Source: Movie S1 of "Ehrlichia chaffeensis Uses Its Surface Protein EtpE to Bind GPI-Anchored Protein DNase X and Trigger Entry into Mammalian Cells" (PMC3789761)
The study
The authors study how Ehrlichia chaffeensis, a bacterium that lives only inside host cells, gets into mammalian cells. They examine one of its surface proteins, EtpE, using latex beads coated with the recombinant C-terminal fragment (rEtpE-C), and test DNase X, a GPI-anchored host cell-surface protein, as a candidate partner.

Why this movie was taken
It is the live-cell imaging part of that test. Monkey endothelial cells (RF/6A) express DNase X-GFP (green); the rEtpE-C-coated beads, 0.5 µm across, are red fluorescent. Beads were incubated with cells at 4°C for 1 h, to allow binding but prevent internalization; unbound beads were washed off and cells moved to 37°C. Single panel, one deconvolution-microscopy plane at the cell surface (0.4 µm thick; label Z=14). Printed clock runs from 2:58.8 to 7:13.0 (min:s) over 16 frames, about 17 s apart on average (methods state 10 s). Time 0 is stated as the warming to 37°C; whether the printed clock uses exactly that zero is unsure. Scale bar 30 µm.

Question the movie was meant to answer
After warming, does the position of the DNase X-GFP signal relative to the beads change or stay the same, and if it changes, how and when?

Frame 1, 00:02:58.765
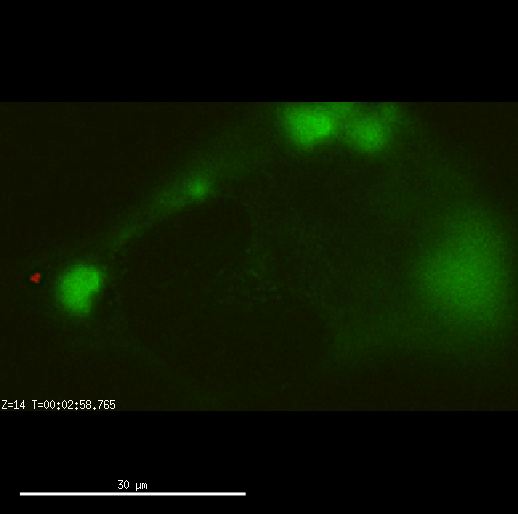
The system is the surface of an RF/6A endothelial cell meeting beads that stand in for *Ehrlichia*. Each bead carries only rEtpE-C, so whatever the cell does to it should reflect that one bacterial fragment rather than a whole bacterium. DNase X is held in the outer leaflet of the membrane by a GPI lipid anchor. In other cells, such proteins diffuse laterally, often associate with cholesterol-rich domains, and can be clustered by multivalent ligands. With no cytoplasmic tail, DNase X would need partners to signal inward. Chilling let beads bind while blocking uptake; warming restores membrane and actin dynamics, so the test is whether DNase X-GFP gathers at the bead, and when.

About three minutes into the clock, DNase X-GFP is unevenly distributed: it is concentrated in several patches toward the cell margin, one about 6 µm across, and weak over much of the cell between them. Two smooth dark ovals, probably nuclear profiles, suggest that this plane also cuts through the cell body, so some patch signal could be an intracellular pool of overexpressed protein or out-of-plane membrane. A bead clump roughly 1.4 µm wide, probably a few beads, sits about 2–3 µm beyond the nearest patch. A very faint DNase X-GFP margin seems to taper past the beads, so they probably lie on or against thin cell edge, but they carry no more signal than their surroundings. The beads and the concentrated receptor candidate are therefore still separate.

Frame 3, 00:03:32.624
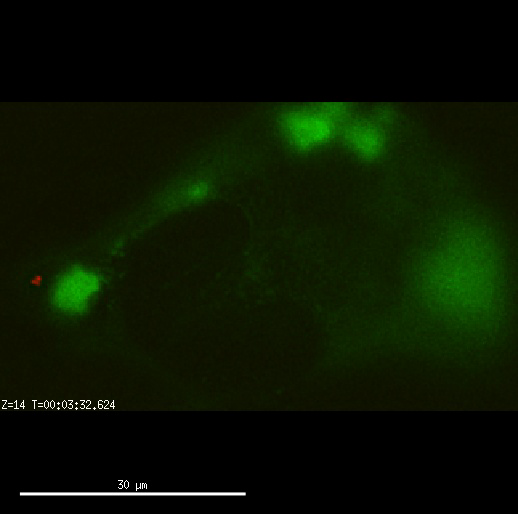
The beads and the nearest DNase X-GFP-rich patch are converging, mainly because the beads shift relative to the whole cell body. Over 34 s, the gap narrows from roughly 2.2 to 1.5 µm. The patch advances about 0.6 µm, but the probable nuclear outlines and the distant patches move about 0.4 µm the same way. Measured against the nuclear outlines, the beads have come inward by about 0.5 µm and the patch has moved outward by only about 0.2 µm. The beads still carry no visible DNase X-GFP, so this is approach without detectable recruitment.

Two processes would produce such convergence. Beads bound to the thin margin could be carried inward by the cortex: retrograde actin flow in the lamellum of other cells runs at 0.05–2.5 µm/min [PMC2535565]. Alternatively, beads held by the substrate could stay put while the cell advances past them. Nothing in view is known to be fixed to the glass, so the two cannot be told apart. Either fits better than free GPI-anchored molecules being captured one by one, which would more likely build up at the bead. Small DNase X-GFP puncta become clearer behind the patch, possibly membrane folds or vesicles entering this plane.

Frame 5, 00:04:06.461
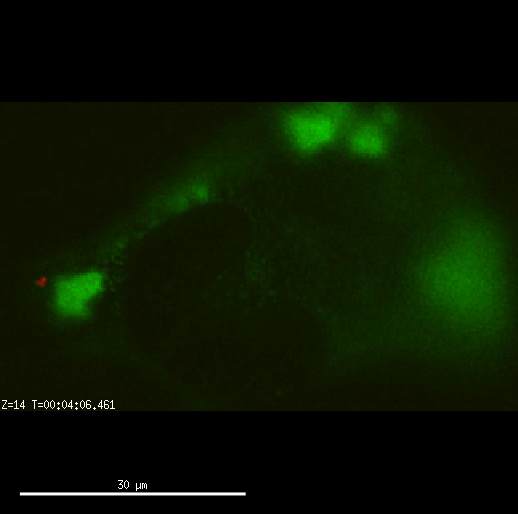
The beads and the nearest DNase X-GFP-rich patch come still closer, to roughly 1.2 µm edge to edge, but the beads carry no more DNase X-GFP than their surroundings. Once the shift shared by the whole cell is set aside, the beads keep moving inward over the cell by about 0.4 µm in 34 s, much as before. The patch's centre hardly moves relative to the cell. The apparent jump and pause of the bead clump is therefore largely cell or stage movement laid over a steady convergence.

The patch does change shape locally, filling out a corner at the level of the beads. That could be membrane rich in DNase X being pushed or redistributed toward them, perhaps by cortical actin, while the steady bead movement would fit either transport on membrane too faint to resolve or a cell sliding past fixed beads. Neither shows a response to rEtpE-C: the distant paired patches also change outline, and the band along the margin breaks into small puncta, so general remodelling after warming, or a slight focus change that sharpens edges, could contribute.

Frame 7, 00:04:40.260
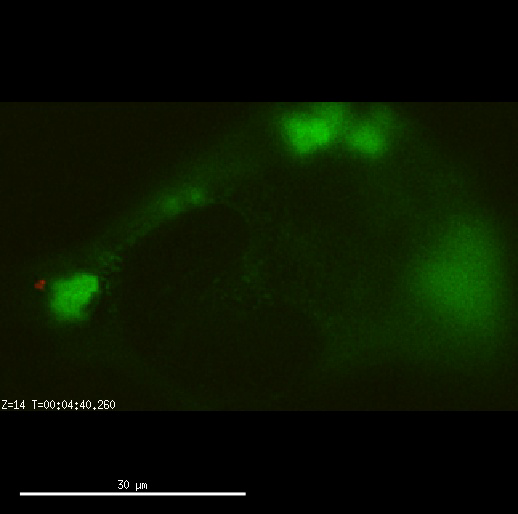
The gap between the beads and the DNase X-GFP-rich patch falls from about 1.2 to 0.6–0.7 µm, little more than one bead diameter, as the beads continue inward over the cell. The patch advances about 0.5 µm, but the probable nuclear outlines move outward by the same amount, so the patch is being carried with the cell body and not moving across it. The bead clump follows the cell's movement along the margin, but only about 0.2 µm of the outward movement. Relative to the cell, it has therefore travelled about 0.3 µm toward the patch. That fits beads carried inward on the cortex or cell body advancing past beads that are held in place; it gives no evidence for DNase X-rich membrane flowing separately to them.

The bead-level corner noted earlier has rounded off, which weakens the idea of a targeted extension. No DNase X-GFP cup or rim appears on the beads, and their faint signal is what the patch's blur gives at that distance, although faint contact is hard to exclude. The distant patches persist with little change, so the cell has not drained DNase X from its whole surface toward the beads.

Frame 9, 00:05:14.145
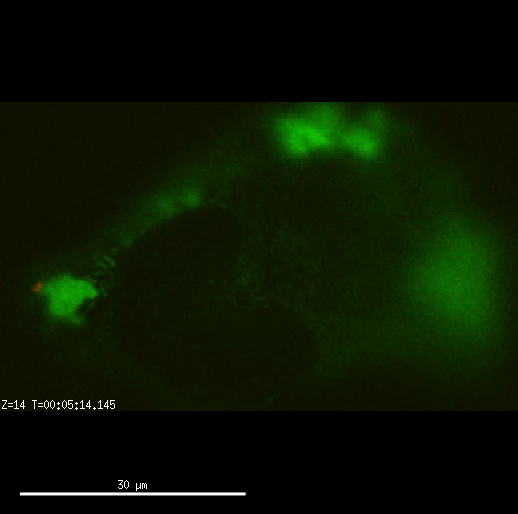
DNase X-rich membrane now reaches the rEtpE-C beads: the patch puts out a shoulder at bead level that closes the last 0.6–0.7 µm and abuts the clump by 5:14, within the limits of blur. This is the first local movement aimed at the beads. The shoulder advances about 1.2 µm, of which the whole cell's shift explains about 0.65 µm and local extension the remaining 0.5 µm, while the beads go on drifting inward relative to the cell.

DNase X-GFP at the beads rises to roughly 2.5 times its 4:40 level above background, and is modestly higher than at the same distance from the patch elsewhere along its front. Overlap is therefore starting where the beads are, though most DNase X remains to one side, with no cup or ring. The extension could be membrane pushed or pulled by cortical actin, or DNase X-rich membrane captured by rEtpE-C; actin is not labelled. The rear notch also reopens and leaves a short tail, so the patch is remodelling on more than one side.

Contact would let rEtpE-C engage clustered DNase X, but one plane cannot distinguish binding from close apposition. The distant patches persist, so any recruitment is local.

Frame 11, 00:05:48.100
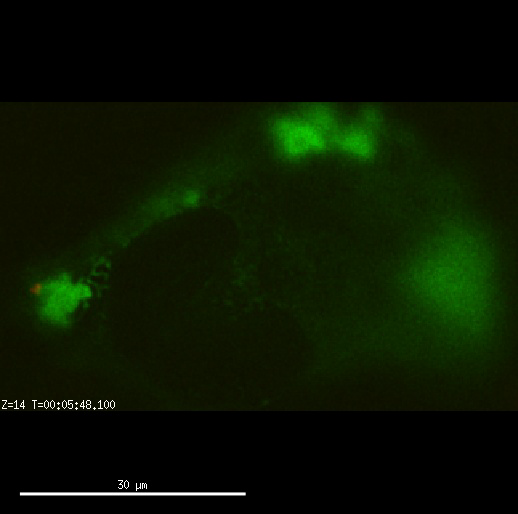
DNase X-rich membrane stays against the rEtpE-C beads and now spreads along their side, so the contact made by 5:14 persists for at least another 34 s. DNase X-GFP at the beads rises a little further by 5:31 and then levels off. It remains modestly above what the patch shows at the same distance elsewhere along its front, so blur from the patch alone does not easily explain it. That fits early local overlap, but the signal still falls away from the patch and forms no cup or ring, so engagement is not proved.

The patch front moves outward by about 0.8 µm at the beads and about 1 µm on the flank away from the marginal spot, until that flank is almost level with the beads. The cell body moves about 0.55 µm the same way, so the local advance is only 0.2–0.5 µm. The patch's total DNase X-GFP has stayed within about 5% of its starting value and the short tail is drawn in, so existing membrane is being redistributed, perhaps by cortical actin, with no sign of large net delivery. The distant paired patches shift with the cell body, while the marginal spot barely moves, pointing to wider remodelling as well as drift.

Behind the patch, the puncta now resolve into small loops, probably membrane folds or tubules, though a slight focus change could reveal them.

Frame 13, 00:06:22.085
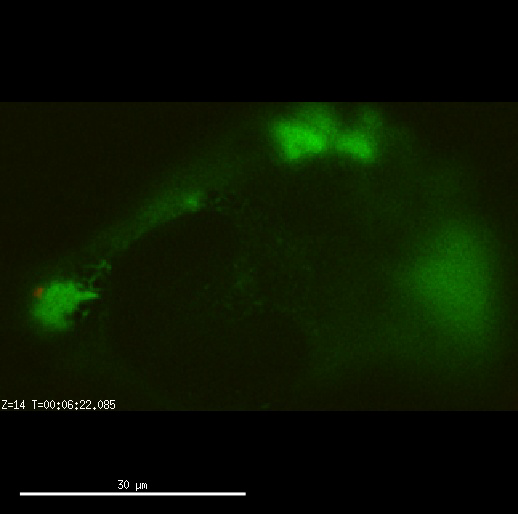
DNase X-rich membrane now flanks the rEtpE-C beads. The patch front on the flank away from the marginal spot advances about 1 µm and passes beyond the clump, nearly all of it local because the cell body has almost stopped moving outward. At bead level, the front instead draws back by about half a micrometre. The beads shift about 0.5 µm along the margin with the cell and about 0.3 µm inward, which the cell's drift does not explain, so they are still travelling inward over it. Contact has lasted at least 68 s, and the beads end against the shoulder on the marginal-spot side.

DNase X-GFP at the beads does not climb further. It is now close to what the patch shows at the same distance elsewhere, so the earlier local excess is no longer clear and partial overlap could be blur. Cortical flow or spreading probably carries the membrane, and rEtpE-C binding could help hold it there; uptake cannot be judged.

At the rear, the corner facing the cell body narrows and draws out by about 1 µm into a spike, so the patch is stretching as well as advancing. The loops behind it open into branched strands. Fine texture becomes clearer beside the marginal spot, suggesting a focus change or wider remodelling rather than a bead-specific response.

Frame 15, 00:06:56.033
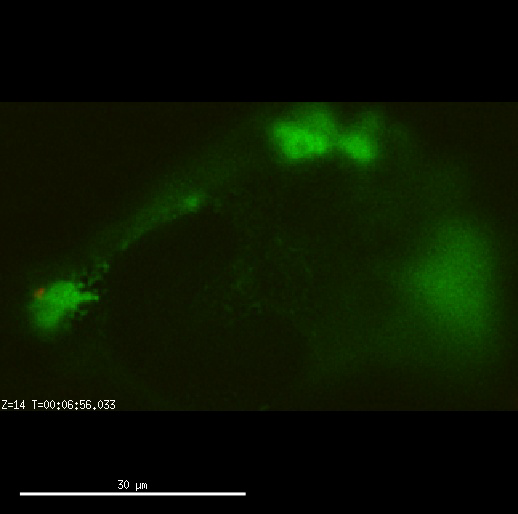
The rEtpE-C beads stay against DNase X-rich membrane, extending the contact to about 102 s while the patch reshapes around a nearly fixed contact point. The beads move no more than about 0.2 µm, and the nearby marginal spot holds still, so drift explains little of this change. At the end of the patch away from the marginal spot, the rear withdraws by about 1 µm while the front fills out by about 0.5–0.7 µm, although the foremost edge gains little. This leaves the patch narrower and more oblique. It looks like redistribution of existing DNase X-rich membrane, perhaps by cortical flow, although tilting out of this thin plane could thin the rear too.

A bead site that stays put while the membrane beside it moves fits tethering by rEtpE-C, but does not prove it. DNase X-GFP still forms no cup or ring, and its main outward movement bypasses the beads on one side. The rear spike persists without lengthening further, while the nearby strands fragment into puncta. The fine texture by the marginal spot is weaker but still present as puncta.

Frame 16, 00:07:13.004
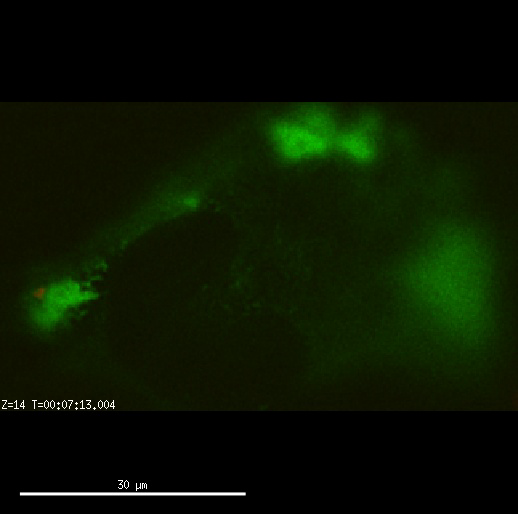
The rEtpE-C beads and the DNase X-rich membrane stay together, with the clump against the patch's front shoulder and moving no more than about 0.2 µm. This extends the apparent contact to about two minutes. The rear spike thickens into a wedge, probably as membrane folds merge or shift into this plane. The patch's concentrated part shrinks a little and draws back about 0.4 µm from the beads, leaving them in its dimmer front. The beads have dimmed gradually since the first frames, mostly before contact, so bleaching or focus is likelier than uptake.

Over the whole movie, DNase X-GFP does change position relative to the beads: a gap of about 2.2 µm closes by 5:14 and does not reopen. Most of that closure is convergence of the beads and the whole cell body, by roughly 2–2.7 µm at about 0.5 µm/min; the patch itself moves only about 0.4–1.3 µm across the cell. DNase X-GFP at the beads rises around contact and then stays level. Persistent apposition fits local engagement of DNase X by rEtpE-C, perhaps with cortical actin drawing bound beads inward. However, no cup or ring forms, the distant patches persist, and without control beads in this movie, general remodelling or cell movement after warming could have brought the two together.

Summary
DNase X is GPI-anchored in the outer leaflet of the endothelial cell membrane, where it could meet the rEtpE-C on the beads. At 2:59, DNase X-GFP was concentrated in a few patches toward the margin, and the bead clump lay about 2.2 µm from the nearest, probably on or against faint thin cell edge. The gap narrowed to about 1.2 µm by 4:06 and closed by 5:14. Most of this was convergence of the beads and the whole cell body: against the nuclear outlines and other patches, the beads came inward by roughly 2–2.7 µm at about 0.5 µm/min, while the nearest patch moved only about 0.4–1.3 µm across the cell. Beads and cell also drifted together about 2 µm along the margin. Around contact, the patch sent a short shoulder to the beads, and DNase X-GFP there rose and then levelled off by 5:31. The patch then spread past them, stretched, and stayed in apparent contact until 7:13, with the beads finally lying within its dimmer front. Its total signal stayed within about 5%, so existing DNase X was redistributed without large net gathering. Distant patches persisted, no cup or ring formed, and uptake could not be judged.

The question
The position changes. DNase X-GFP is separate from the beads at 2:59, closer at 4:06, abutting them at 5:14, and flanking and partly overlapping them at 6:22 and 7:13. The movie answers the positional question clearly for this one bead clump, with contact timed to between 4:40 and 5:14 on the printed clock. It only partly shows recruitment: DNase X-GFP at the beads was modestly higher than elsewhere at the same distance from the patch only from 5:14 to 5:48, it never peaked on them, and most stayed to one side. It does not show that rEtpE-C caused the movement or bound DNase X, because general cell movement after warming remains possible and this movie has no control bead or second membrane marker. Companion movies of fixed macrophages at 30 min help: DNase X is strongly concentrated around clustered rEtpE-C beads, whereas uncoated beads are scattered with little or no local excess. Those are other cells and a single time. Other studies report that EtpE-C binds DNase X, that CD147 relays the signal inward [PMC7175088], and that bead entry needs N-WASP and actin [PMC5698551].

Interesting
1. The beads travel inward over the cell steadily, against several landmarks. Retrograde actin flow could carry beads bound to the thin margin toward DNase X-rich membrane; lamellum flow in other cells spans 0.05–2.5 µm/min [PMC2535565], and papillomavirus particles ride actin protrusions inward at about 2 µm/min [PMC2518865]. Alternatively, beads stuck to the glass could be overtaken by an advancing cell. Confidence is high for the relative motion and low for mechanism. Add substrate fiducials and an actin marker, and compare uncoated beads with and without actin or myosin inhibitors.

2. The patch's shoulder reaches the beads at 5:14, with a modest local excess of DNase X-GFP that is no longer clear from 6:05. This could be brief capture by rEtpE-C, or a chance protrusion. Confidence is low, from one clump and one plane. Repeat in three dimensions with many beads, a second GPI-anchored protein and DNase X knockdown.

3. Loops and branched strands appear behind the patch from 5:14, and a spike from 6:05. They could be retraction fibres, folds or tubules returning membrane. Confidence is moderate that the structures are real but low on identity, because focus may reveal them. Use fast volume imaging with membrane and endosome markers, then correlative electron microscopy.

